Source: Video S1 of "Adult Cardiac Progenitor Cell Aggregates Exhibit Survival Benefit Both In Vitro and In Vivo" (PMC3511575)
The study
The authors isolate cardiac side population (CSP) progenitor cells (CD31-negative, Sca-1-positive) from adult mouse hearts, culture them in arrays of small moulded wells or as 2D monolayers, and compare how culture format affects cell survival under stress and after injection into injured mouse hearts.

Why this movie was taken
It is part of the basic description of the culture method. A suspension of CSP cells (passage 4-6) was wiped across an array of polyethylene glycol microwells, nominally 200 µm in diameter, and the array was then placed in medium. The movie is a single-panel phase-contrast time-lapse of one microwell, with no fluorescent marker and no stress treatment stated. The printed clock (hours:minutes:seconds) runs from 0 to about 11 h 55 min over 144 frames, about 5 min apart. There is no scale bar. The seeding density used for this well is not stated.

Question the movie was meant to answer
How do the seeded cells behave in the microwell over about 12 h, and do their arrangement, overall extent and outline change, and when?

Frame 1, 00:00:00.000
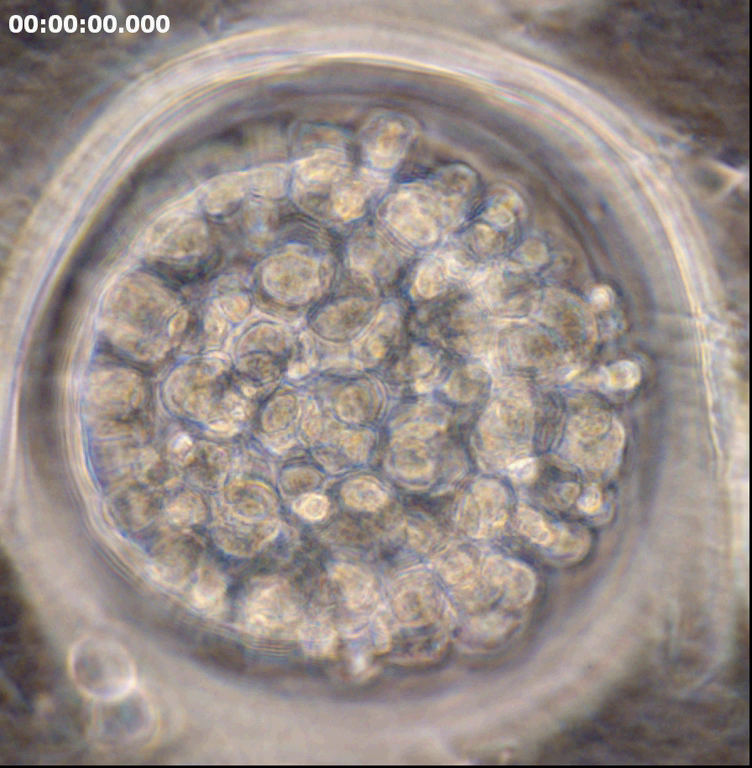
These cardiac progenitor cells have been stripped of their attachments and settled together into a well of polyethylene glycol, a gel that adsorbs little protein and so gives integrins little to grip. On a dish, CSP cells would spread as a monolayer; here the main available partners are other cells. In other dispersed adherent cells, first contacts can form without cadherin, but cadherins and actin are needed to hold them and draw the group into a spheroid (epithelial lines, PMC6361217). Enzymatic detachment can also strip N-cadherin, which fibroblasts then restore over time (PMC7787963). The movie asks whether, and how fast, CSP cells do this without any added stress; with no marker, adhesion and contraction can only be inferred from shape.

At the start the cells are a crowded, loosely packed heap. Most are still rounded, with their own sharp outlines and dark clefts between them, so contacts are probably small and immature. Overlapping, out-of-focus cells show the heap is more than one layer deep. Its edge is lumpy where single cells bulge freely, but smooth along one side, where the well floor or wall probably confines it. The heap fills most of the well. A few small, very bright bodies may be dying cells or fragments, though tightly rounded live cells would look similar. Two round bodies outside the well are probably cells missed by the wiping.

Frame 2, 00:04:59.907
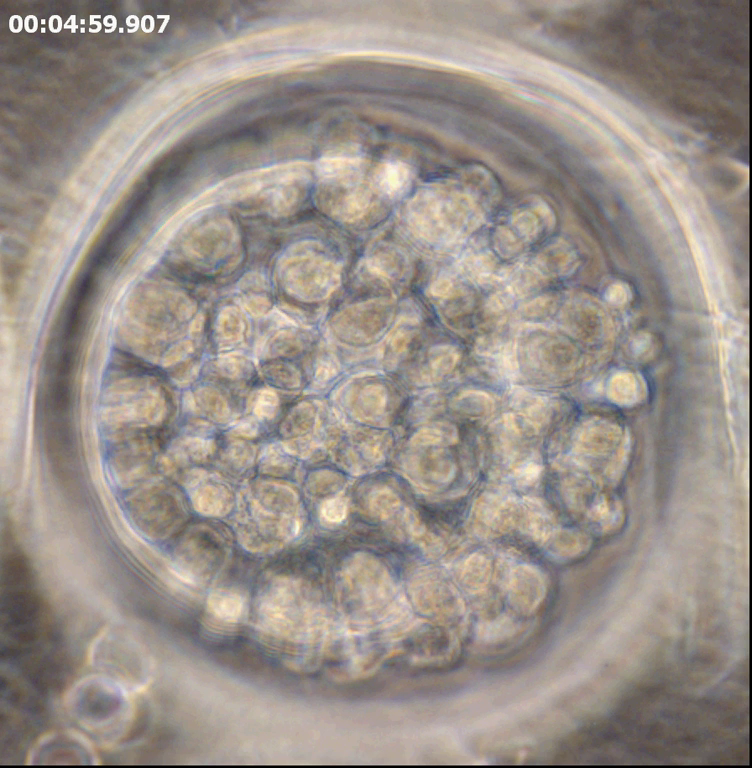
The cells are still shuffling within a loose heap and have not begun to draw together. Once the small shift of the whole well is discounted, the heap reaches as far in every direction as before and its free edge is still lumpy. Inside, several neighbours have changed places. Near the wall-side interior, a large lobed cell is no longer recognisable, and several smaller rounded cells now occupy its place; it probably rolled aside or sank, though a slight focus change could also expose a different layer. A protruding cell at the margin has also shifted, while many large cells keep their neighbours.

Such slippage within five minutes suggests weak, reversible contacts. Settling by gravity or medium flow, with some active cortical movement, could explain it without coordinated contraction. The smooth side still follows a fixed arc of the well, supporting confinement there over tissue-generated rounding. The cells outside the well have also moved, as expected if they are barely attached to the gel.

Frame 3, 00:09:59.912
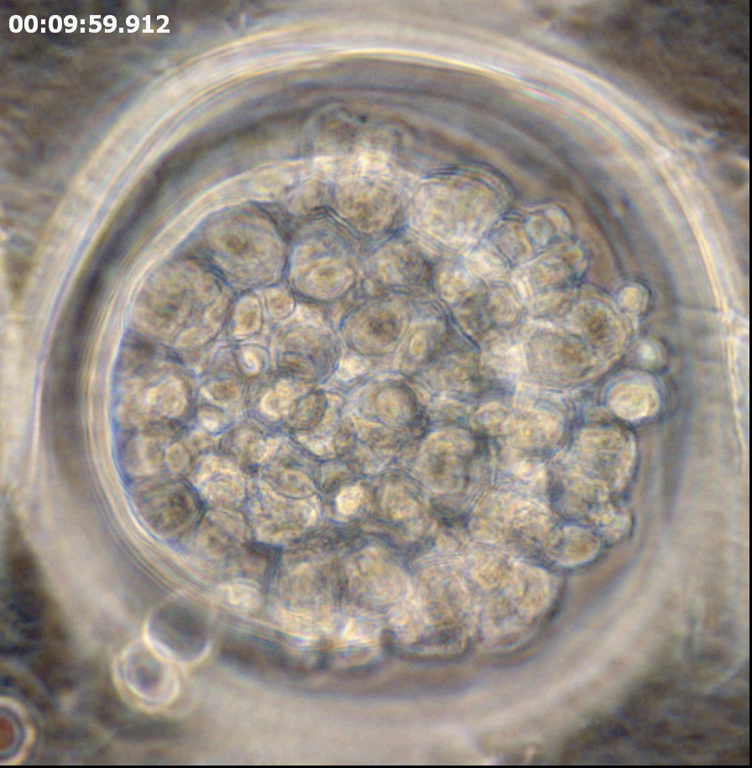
The cells are beginning to pack more closely in places, but the heap as a whole has neither contracted nor moved far. Relative to the well, cells along the smooth side and in the interior shift inward by only about a tenth of a cell diameter, while the opposite margin keeps its place. More telling is the broad cleft between the lower row of cells and the interior, which has narrowed as the cells on either side came together. Cadherin contacts could be spreading there, though settling or a slight focus change would look similar.

Small interior cells keep rearranging while larger neighbours stay together, so contacts probably still slip. Outside, a pair of round cells has travelled about one cell diameter together onto the well rim, faster than such cells usually crawl. Medium flow probably carried them and may have nudged the heap too. The smooth arc keeps its place relative to the rest of the well, so it belongs to the well and confines the cells along that side.

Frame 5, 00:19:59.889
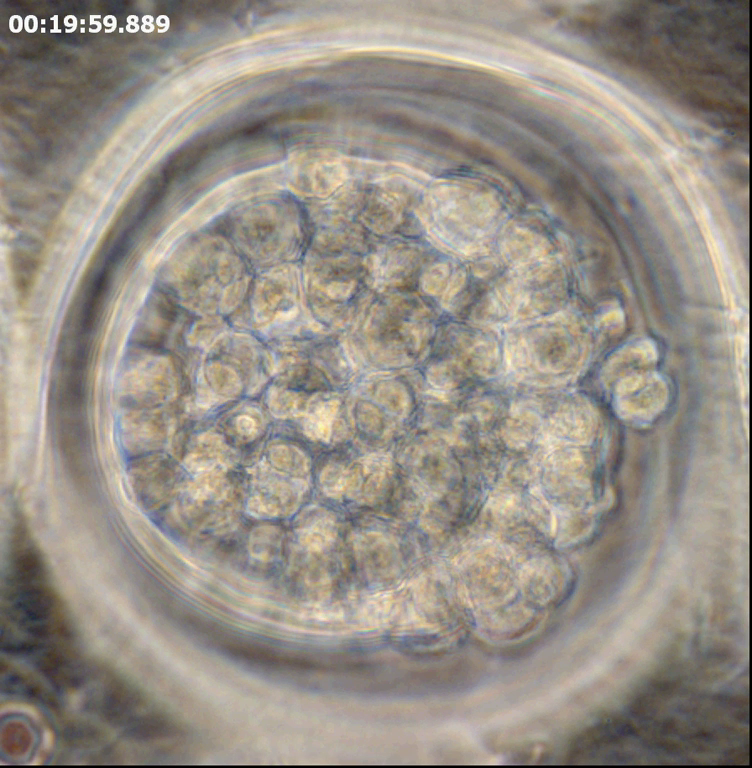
The cells are beginning to draw together as a group. Margins on several sides now retreat inward: cells near the upper wall move away from the smooth arc, the lower row moves up against the interior, and much of the free side pulls in by up to about half a cell diameter. The middle of the wall side stays pressed against the arc. The cleft noted earlier has largely closed, supporting real packing. Cadherin contacts are probably spreading and actomyosin tension may be starting to pull on them, though cells dropping off the rim onto the well floor would also narrow the heap.

Several upper interior neighbours now meet along straighter shared borders, as expected when contacts widen, but other clefts persist and small cells still rearrange. Two rounded bodies remain proud of the free margin, so integration is uneven. The smooth arc stays put as cells leave it, which confirms that it is part of the well. The pair on the rim has gone, confirming its loose attachment.

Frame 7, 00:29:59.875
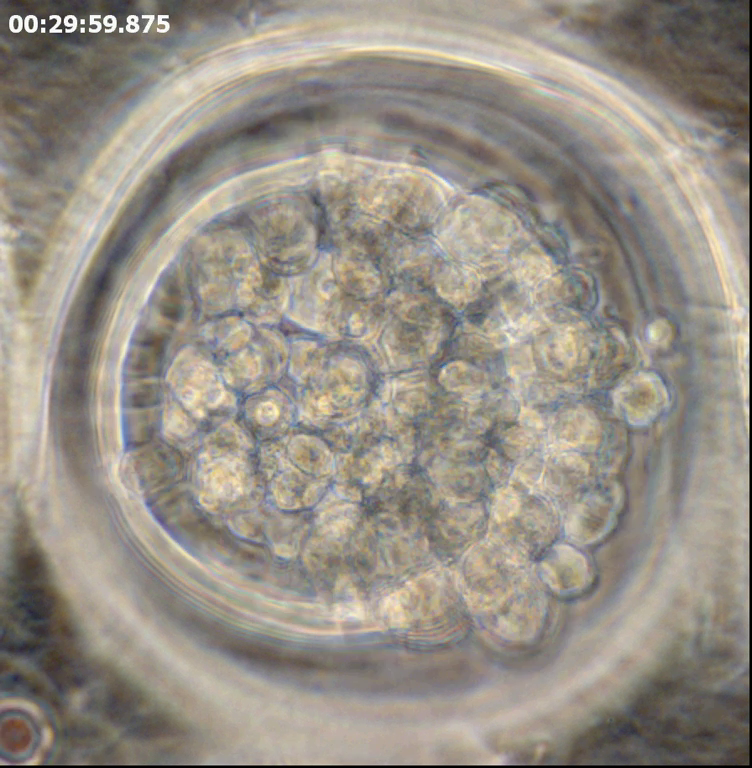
The group is pulling off the wall side of the well, and mostly as a unit. Cells along the middle of that side retreat first. Those above and below follow in the second five minutes, opening a gap of up to about a cell diameter along much of the smooth arc. Cells that follow their neighbours suggest contacts now strong enough to transmit force, probably cadherin junctions under actomyosin tension. One cell stays at the arc while its neighbours leave, so coupling is incomplete.

The opposite margin does not retreat but bulges slightly outward, so net narrowing is small and part of this is sliding, perhaps by settling or flow. The inward movement I noted there last time has not continued. Near the retreating side, several small cells now sit within one rounded contour, probably a local clump forming, though cells turning over could look the same. On the free side, a round cell has come to stand clear of its neighbours, and the protruding pair now appears as one body, perhaps because its cells overlap.

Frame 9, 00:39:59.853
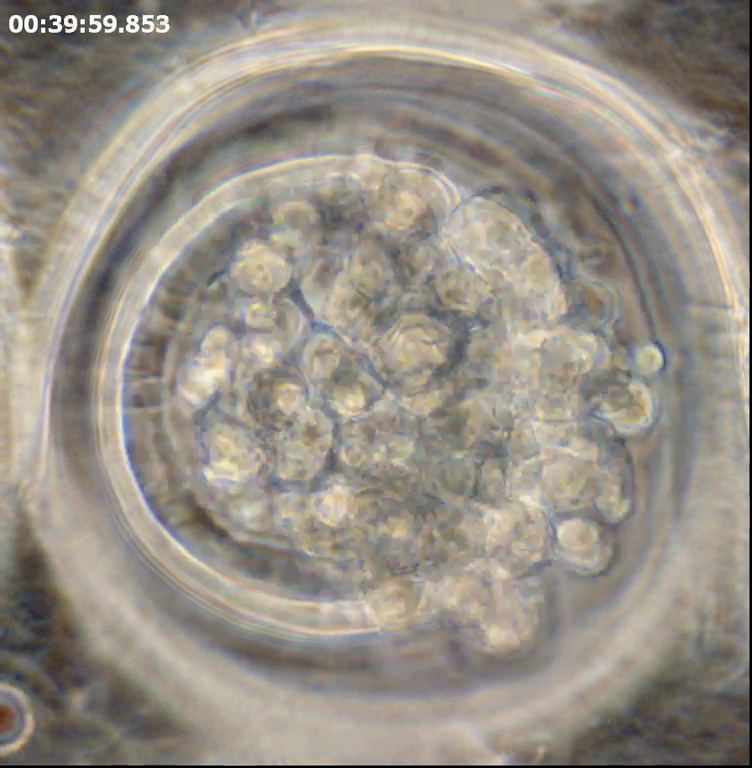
The cells are now contracting into local clumps while the wall side keeps pulling inward, so the group is starting to narrow rather than just slide. The upper wall-side cells retreat most, by most of a cell diameter. The opposite margin largely holds its place this time, and the round cell standing off it draws slightly inward, so settling or flow in one direction explains this less well. The cell left at the arc stays for the first five minutes and is then no longer recognisable there; it may have rejoined the group or slipped out of focus.

On the upper free side, two large neighbours now share one smoother contour, and inside, a bright-centred cell has come up against the small-cell clump. Cadherin contacts are probably widening under cortical tension. A dark cleft still separates wall-side cells from the centre, so cohesion looks local. Fainter borders elsewhere may partly reflect focus. On the lower free side, a round cell has moved along the margin rather than integrating.

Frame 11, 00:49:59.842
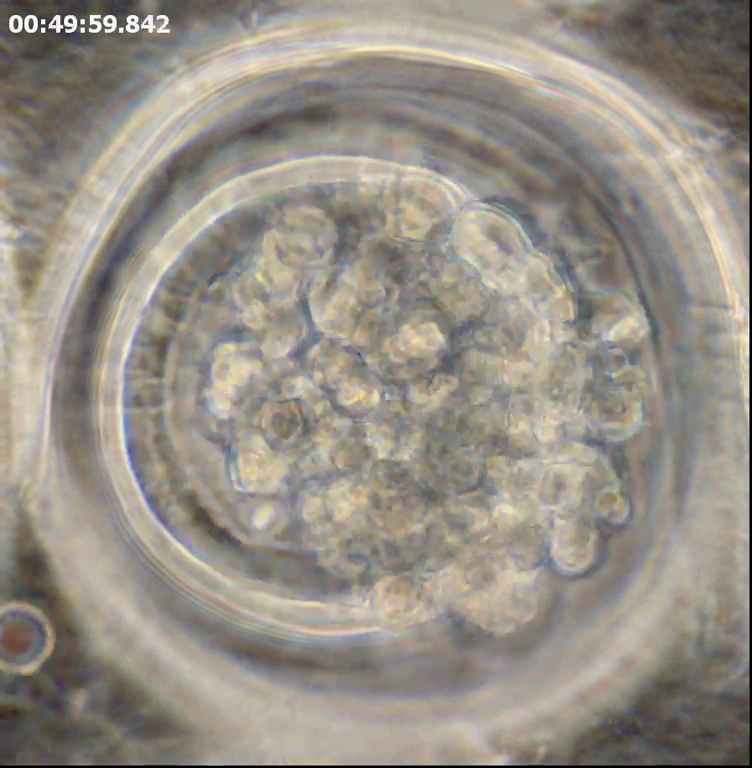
The aggregate is still contracting, mainly from the wall side. Wall-side cells pull in by up to about half a cell diameter while the opposite margin changes locally but gains little net extent, so the group narrows modestly. The lower margin also draws in, and two bulging lobes there now share a rounder outline, as expected if cadherin contacts widen under cortical tension.

Packing inside is not steady. One short cleft closes in the first five minutes while the cleft between the wall-side cells and the centre branches and lengthens; later its diagonal arm largely closes, leaving a short gap. Contacts are probably still opening and re-forming, though cells turning over could contribute.

Integration is uneven: the small body standing off the free margin appears to join it, while a neighbouring cell shifts outward and a small bright body near the wall lags behind. A loose cell outside the well drifts about its own diameter, so flow may still contribute.

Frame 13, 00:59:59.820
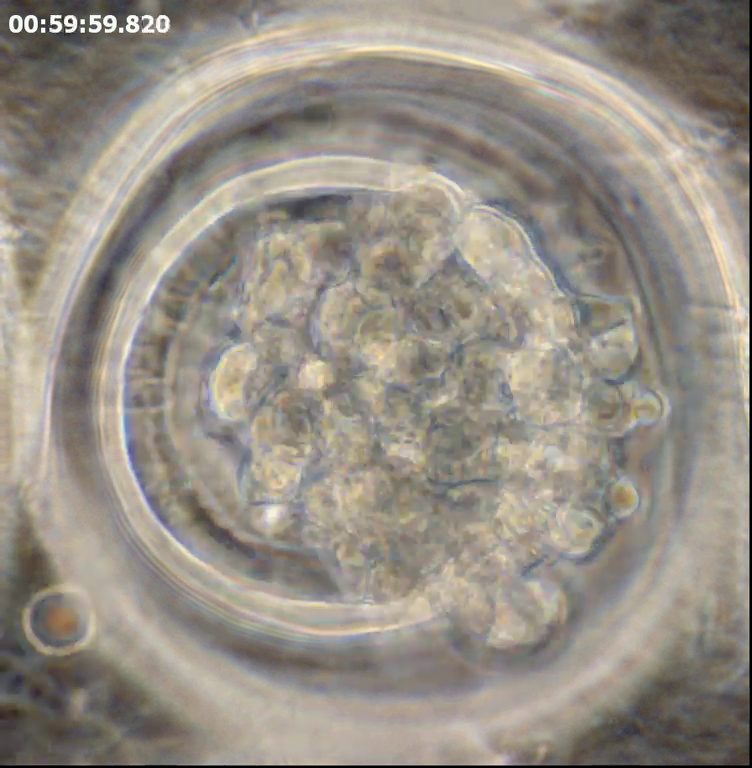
The cells are now consolidating where they touch, but the aggregate as a whole is hardly narrowing. The large wall-side cell stays where it was while cells just below it edge inward, and a gap opens under the upper arc as cells there pull away. In the first five minutes several interior cells gather within one rounded contour. The cleft beside them then thins, and many neighbouring outlines blur together. Along the upper free side, the large cells share a longer, smoother edge. Cadherin contacts are probably widening and cortical tension smoothing the free surface, though settling or focus could also soften borders.

Contraction is still not coordinated: the lower lobes bulge outward, reversing their recent retreat, while a cell just above them tucks in. A short cleft lengthens in the lower interior. A small body again stands clear of the free margin, beside a larger rounded cell; it may be the one that recently met the group, but it cannot be followed with certainty through the crowd. Another small body protrudes nearby, possibly a loose cell or a bleb.

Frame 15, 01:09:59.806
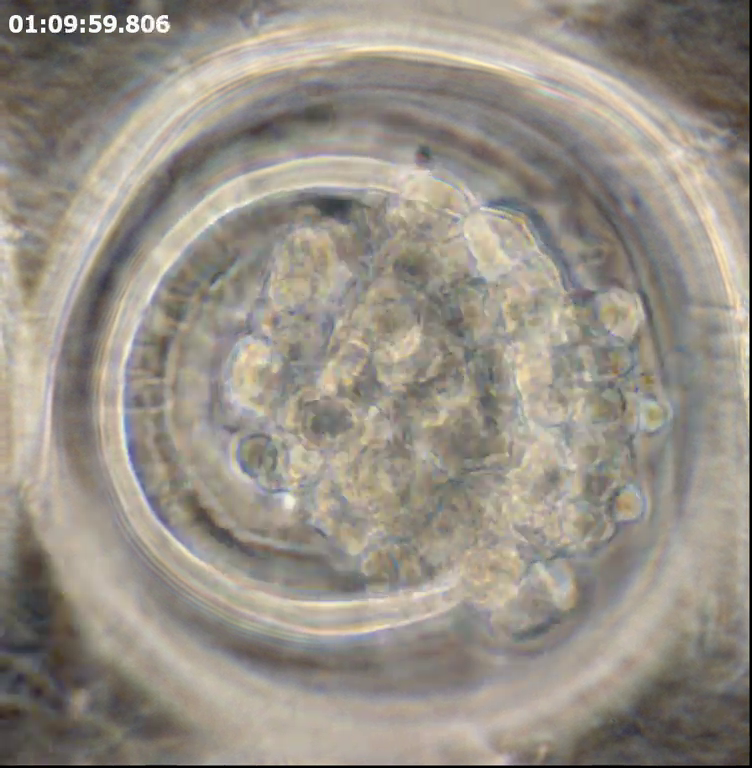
The aggregate is narrowing again, still almost entirely from the wall side. The large wall-side cell and the clump above it move inward in both five-minute steps, reaching roughly half a cell diameter, and the lower wall-side margin draws up too. The opposite margin gains little net extent, so this is more than sliding. Cadherin contacts under actomyosin tension could produce it, although settling toward the centre could contribute.

Along the lower free side, a previously distinct round cell blends into its neighbours and the notch beside it fills, consistent with contact widening. Inside, many outlines soften and the lower cleft becomes less distinct, but focus may contribute.

Rearrangement continues: in the second five minutes, a rounded cell with a sharp outline bulges from the wall-side clump, which had shared a smoother contour. It may have rolled out or partly detached. Small bodies on the free margin still stand proud. The loose cell outside reaches the rim and then disappears, so flow persists, but its direction differs from the inward movement.

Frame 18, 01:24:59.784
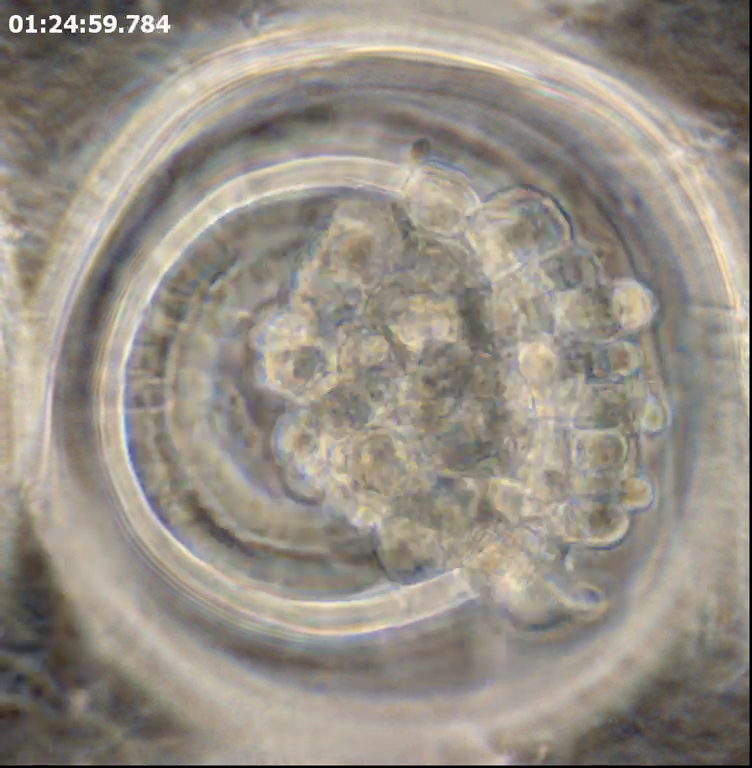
The aggregate is still contracting from the wall side, while cells on the free side look more separate. The upper wall-side clump moves inward at every step, almost a cell diameter in all, and the large cell below it follows by roughly half that. Because the opposite margin shifts slightly outward, net narrowing is modest. Probably, actomyosin tension is acting through contacts that already hold the wall-side cells together, with sliding contributing.

The sharp-outlined cell that bulged out earlier travels along the margin toward the large cell. By the end a dark-centred cell sits pressed against the large cell, probably the same one, so rolling out was likelier than detachment.

Along the free side, the smooth shared edge has broken into distinct rounded cells, so that smoothing was reversible or partly focus. The well's arc seems to continue beneath this row, so these cells may be perched on its edge, which could hold them back. The lower lobes draw together, leaving a narrow, bleb-like projection.

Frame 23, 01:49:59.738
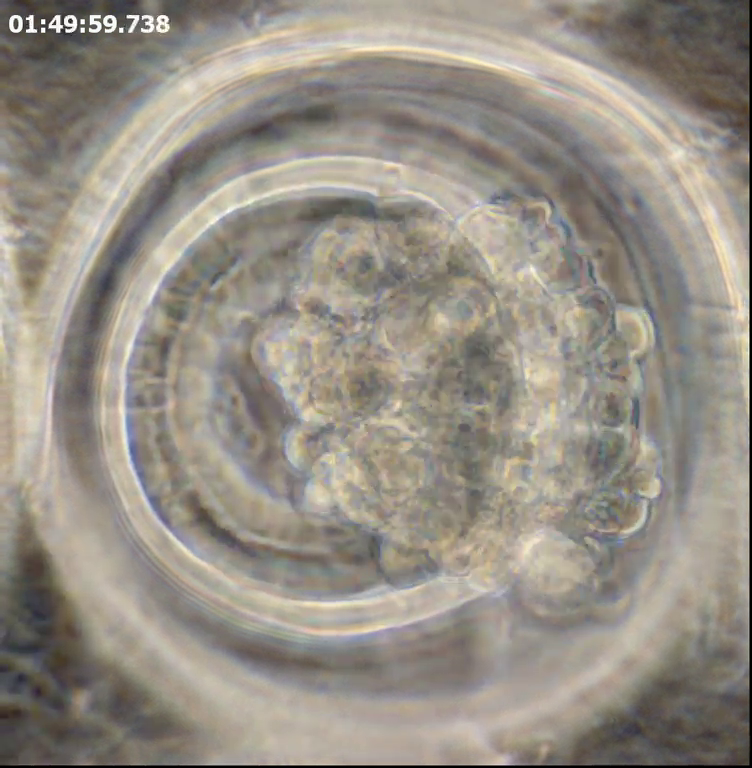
The aggregate is now compacting by drawing in stragglers at its ends and smoothing its surface, while wall-side retreat has stalled. The cell perched on the upper rim flattens and merges into the group within about fifteen minutes, exposing the well's arc. At the lower end, the lobes round into one body and their narrow projection is no longer distinct. Along the free side, deep notches between rounded cells become shallower, though small cells still protrude. Spreading cadherin contacts, with cortical tension pulling cells inward, would explain this, although slipping off the rim could help.

The wall-side margin holds or bulges slightly outward even as its outlines blend, so the group has become more cohesive without narrowing much side to side. The arc now shows more clearly beneath the group, supporting the idea that free-side cells sit on the rim and resist inward pull.

Inside, a bright-edged rounded profile appears, shrinks and fades. It is probably a cell being covered by neighbours or a closing gap; focus could contribute, and no division is evident.

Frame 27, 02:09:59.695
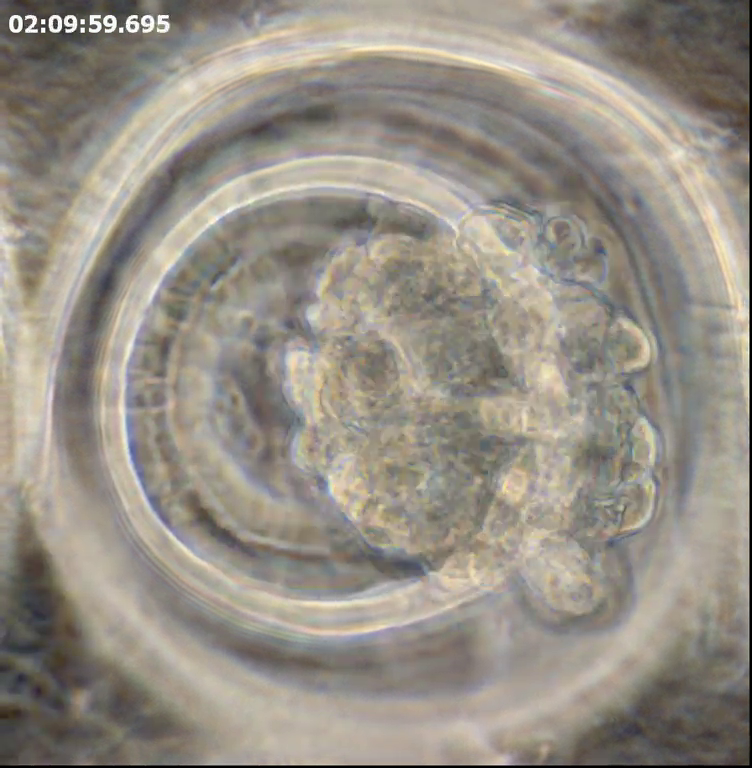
The part of the aggregate inside the arc is contracting again and rounding into a compact body, so the stall in wall-side retreat was only a pause. After little change in the first five minutes, the wall-side margin pulls in by roughly half a cell diameter. Cells also draw away from the upper arc, leaving a thin remnant there, and the separate bulges along the lower wall-side margin merge into one smoother curve. Many interior outlines blur together. Cadherin contacts are probably widening while cortical actomyosin shortens the free surface, although focus may soften some borders.

Cells on the free side are not keeping pace. Their margin stays put or shifts slightly outward, and the notches I described as becoming shallower reopen, separating small clusters and rounded cells. The lower lobe narrows but still projects. These cells probably remain held by the rim or weakly coupled to the core, so tension gathers the inner cells first. A curved boundary still sets off one interior group, so even the core is not fully integrated.

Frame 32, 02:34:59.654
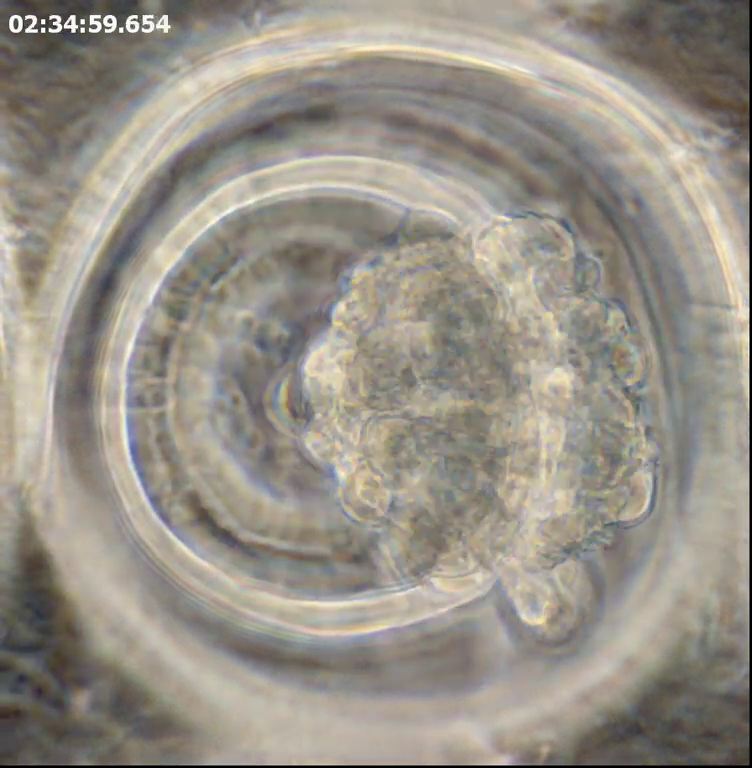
The free-side cells are now being drawn into the aggregate, so compaction is no longer confined to the core. The separate cells on the upper rim gather over successive frames into one rounded lobe, and most notches along the free margin become shallow as protruding cells flatten against neighbours. This weakens my suggestion that the rim or weak coupling was holding them back. Cadherin contacts are probably spreading there, with cortical tension shortening free surface. Net extent changes little: the wall side retreats only slightly, mostly in the last ten minutes, and the free margin barely moves.

Inside, the curved boundary around the dark-centred wall-side group and the cleft beside it fade, consistent with integration, though focus or overlap could hide borders.

In the last two frames, a clear dome swells from the wall-side margin, perhaps a membrane bleb or a cell squeezed outward. The lower lobe still projects and has narrowed, and a thin remnant still reaches the upper arc.

